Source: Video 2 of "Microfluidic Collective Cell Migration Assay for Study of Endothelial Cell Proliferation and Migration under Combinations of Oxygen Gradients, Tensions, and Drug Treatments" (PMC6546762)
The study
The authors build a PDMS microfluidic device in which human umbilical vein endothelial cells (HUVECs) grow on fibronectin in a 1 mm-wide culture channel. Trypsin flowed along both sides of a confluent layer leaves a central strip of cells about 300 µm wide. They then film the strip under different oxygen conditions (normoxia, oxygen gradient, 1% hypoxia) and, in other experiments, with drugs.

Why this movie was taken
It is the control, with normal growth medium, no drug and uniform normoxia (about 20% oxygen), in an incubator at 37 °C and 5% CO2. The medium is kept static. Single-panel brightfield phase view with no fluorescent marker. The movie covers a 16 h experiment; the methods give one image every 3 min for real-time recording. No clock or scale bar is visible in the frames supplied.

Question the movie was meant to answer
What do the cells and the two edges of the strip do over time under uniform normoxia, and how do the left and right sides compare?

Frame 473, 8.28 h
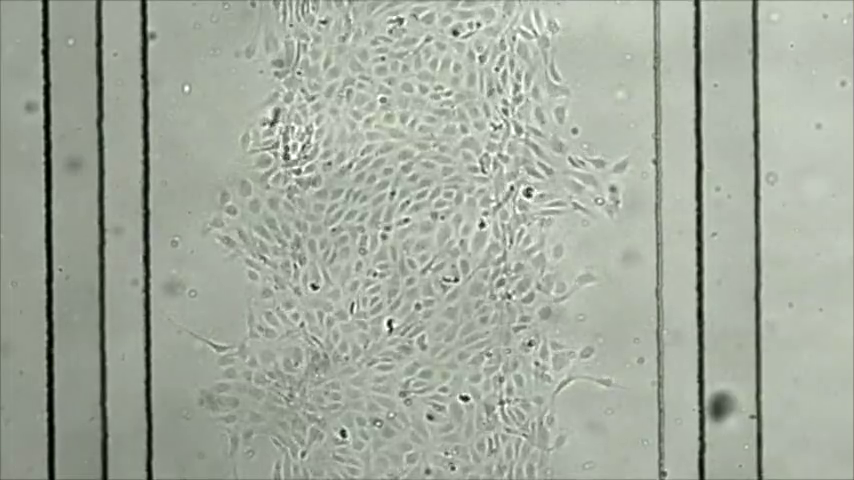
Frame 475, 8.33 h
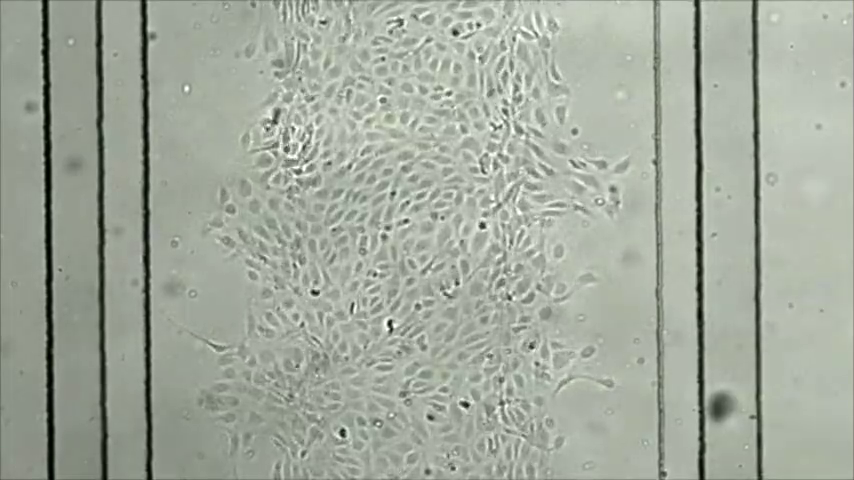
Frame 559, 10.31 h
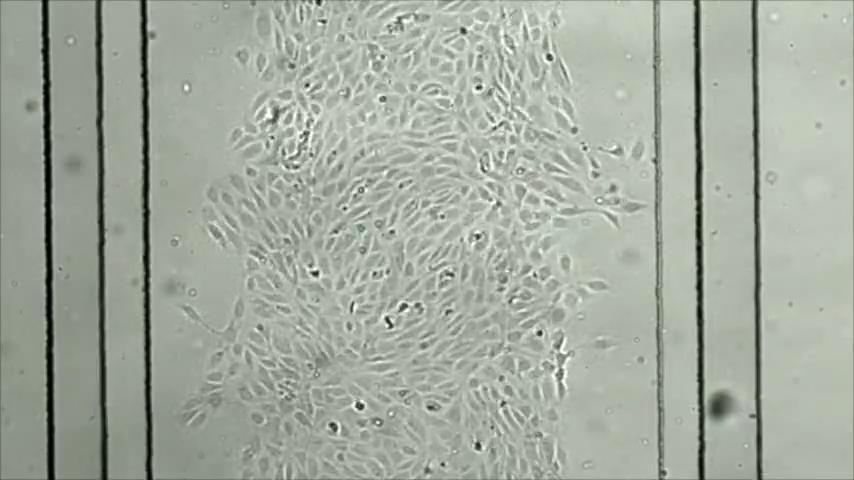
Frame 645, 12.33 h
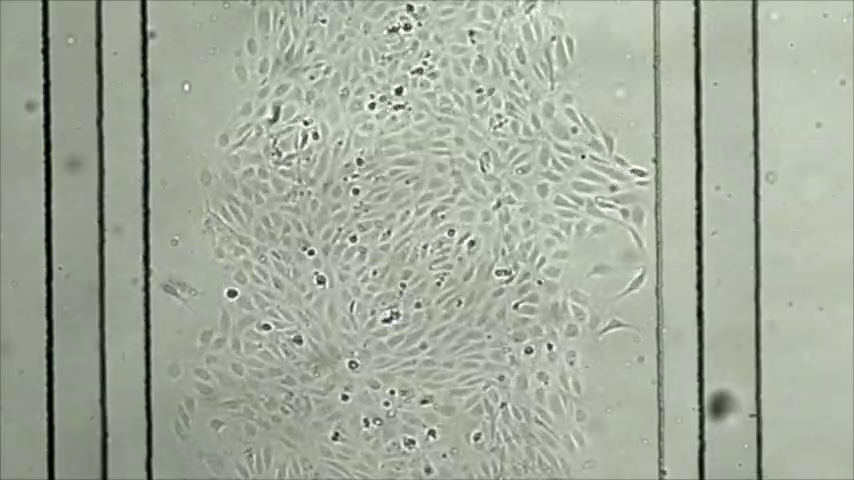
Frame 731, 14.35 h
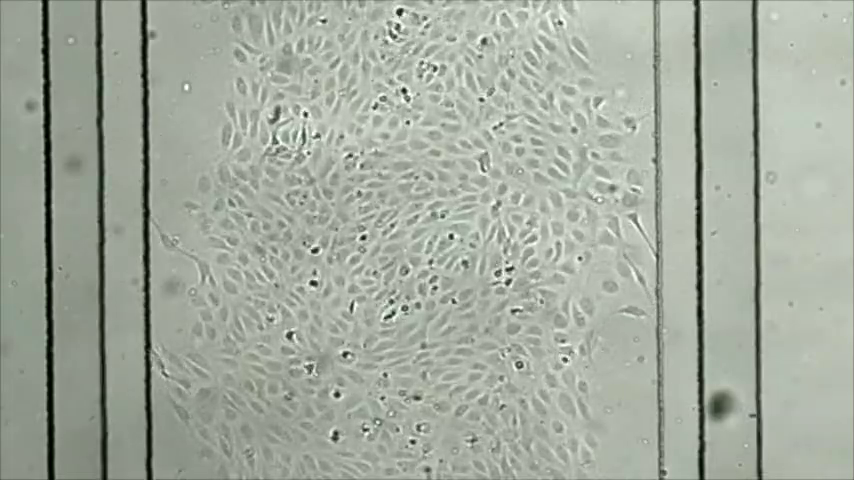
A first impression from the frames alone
A time-limited burst of probable cell death, confined largely to the old core. Seen: strongly dark bodies roughly double between about 10.4 and 12.0 h after hours of slow change. Several sites turn granular and split in place, and the bodies then persist. They lie mostly in the originally confluent area, while newly covered ground has few. The layer does not open. Known: death spread independently over hours would not usually produce such a step, whereas a shared trigger or accumulated stress can. Inference: a common cause such as medium depletion in static culture, crowding, or a disturbance may have crossed a threshold. Some bodies could be mitotic cells or settled floaters, and retention of debris only on the older sheet could mimic core-specific death.

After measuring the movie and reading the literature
Brief cell-death burst after a mid-run disturbance
In the untreated control film, 14 of the 22 probable cell deaths that we scored fell within under two hours, starting about an hour and a half after the picture itself shows a sudden disturbance, but what caused either is not shown.

What is missing comes first: no death marker, no temperature or door record, no replicate control movie, and scoring by one unblinded reader. The cause is therefore untested.

What is seen is a short spell of cell death in one control strip. Attached cells turn granular, bleb and collapse into dark bodies that stay put, which looks like apoptosis. An automatic search sorted by eye gave 22 probable deaths. Fourteen fall within 1.76 h from 9.65 h, against about six expected in the best window. The result survives weighting for detection area, dropping weak events (13 of 18) and merging neighbours (12 of 20). Only one of 22 comes after 12 h.

Two parts of the first report shrink. The doubling of dark bodies is about 1.65x from a trough caused at least partly by lost contrast, and 1.35x from the earlier plateau. Fourteen of 16 burst deaths lie in the original footprint, which holds about 60% of cells, but one possible missed rim death makes this 14 of 17 and borderline, and deaths outside the burst are also mostly there (4 of 6). Deaths do not spread from neighbour to neighbour in any detectable way.

A cue the first reader missed is a disturbance at 8.14-8.5 h: the device shifts half a pixel, brightness drops, and both recover over about an hour or more, resembling the start of the movie. I infer an incubator opening; Methods mention stills at the 8th hour, though not necessarily in this run. In the gradient movie, 4 of 9 deaths fall in the same lag after its own jolt (1.29 expected), but I chose the lag after seeing the data and its burst is not significant by scan. Against this reading, hypoxia has a burst, 7 of 13 from 10.8 h, with no jolt, and sheet speed rose rather than fell at the disturbance. Medium depletion remains the main rival, because the normoxia and hypoxia bursts come at similar clock times.

The paper plots migration distance, directionality and cell number, and Figs 2, 4, 5 and 6, the text and the supplement do not mention death or a disturbance. The nearest paper opened concerns deep cooling and leukocyte passage. Stress-related death in culture is ordinary; only this timing record is new. A fair test would open the incubator at chosen hours, with a caspase reporter, logged temperature and refreshed-medium controls.

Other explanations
1. Medium depletion or waste in static culture, about 25%. For: bursts at similar clock times in normoxia (from 9.65 h) and hypoxia (from 10.8 h). Against: only 1 of 22 main-movie deaths after 12 h with no medium change reported; no significant gradient burst.
2. Delayed trypsin damage or crowding, about 10%. For: 14 of 16 burst deaths in the old footprint. Against: trypsin acts at the edges; crowding eases as the sheet spreads; the bias is weak once the possible rim death is added.
3. Contrast recovery or chance making the burst, about 10%. For: the rise starts from a contrast trough; events are few; scoring unblinded. Against: the timing survives four sensitivity tests and blebbing is visible.
4. Contagious death, about 5%. Against: Knox p = 0.69; but 16 events give little power.
5. Mitosis or settled floaters as the main cause, under 5%. Some candidates were divisions and were excluded.

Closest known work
Nearest opened: PMC4766492 (keyword passages only), endothelial cells cooled and rewarmed. Same: temperature change on endothelium. Differs: deep hypothermia; endpoints are leukocyte transmigration and JAM expression; no death time course in the passages seen.
Abstract openings only: PMC10342108 (HEK293 death on cooling and rewarming; prolonged cold storage) and PMC11308913 (apoptosis-linked ERK waves in MCF10A; signalling, not a death burst).
Left as new: only the timing record, a death burst in one control HUVEC strip after an image disturbance. No direct match in open titles and abstracts.

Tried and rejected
- Dark-pixel and component counts: dominated by cell outlines and focus, no clean step.
- Raw dark-body count: confounded by the contrast dip.
- Granular activity: rises from 10.5 to about 26 but stays above 20, so it does not isolate onsets.
- Contagious spread: Knox negative.
- Strict core confinement: possible rim death, and non-burst deaths show a similar location (4 of 6).
- Right-rim dark cells, frames 525-563: contracted and mostly respread; not scored.
- Splicing: not seen.
- Slowing on cooling: not seen.
- Detection area: 49-74% of core pixels free for new bodies, lower early; weighting for it leaves the result unchanged.
- My first hypoxia window (11.0 h) was wrong; it starts at 10.8 h.

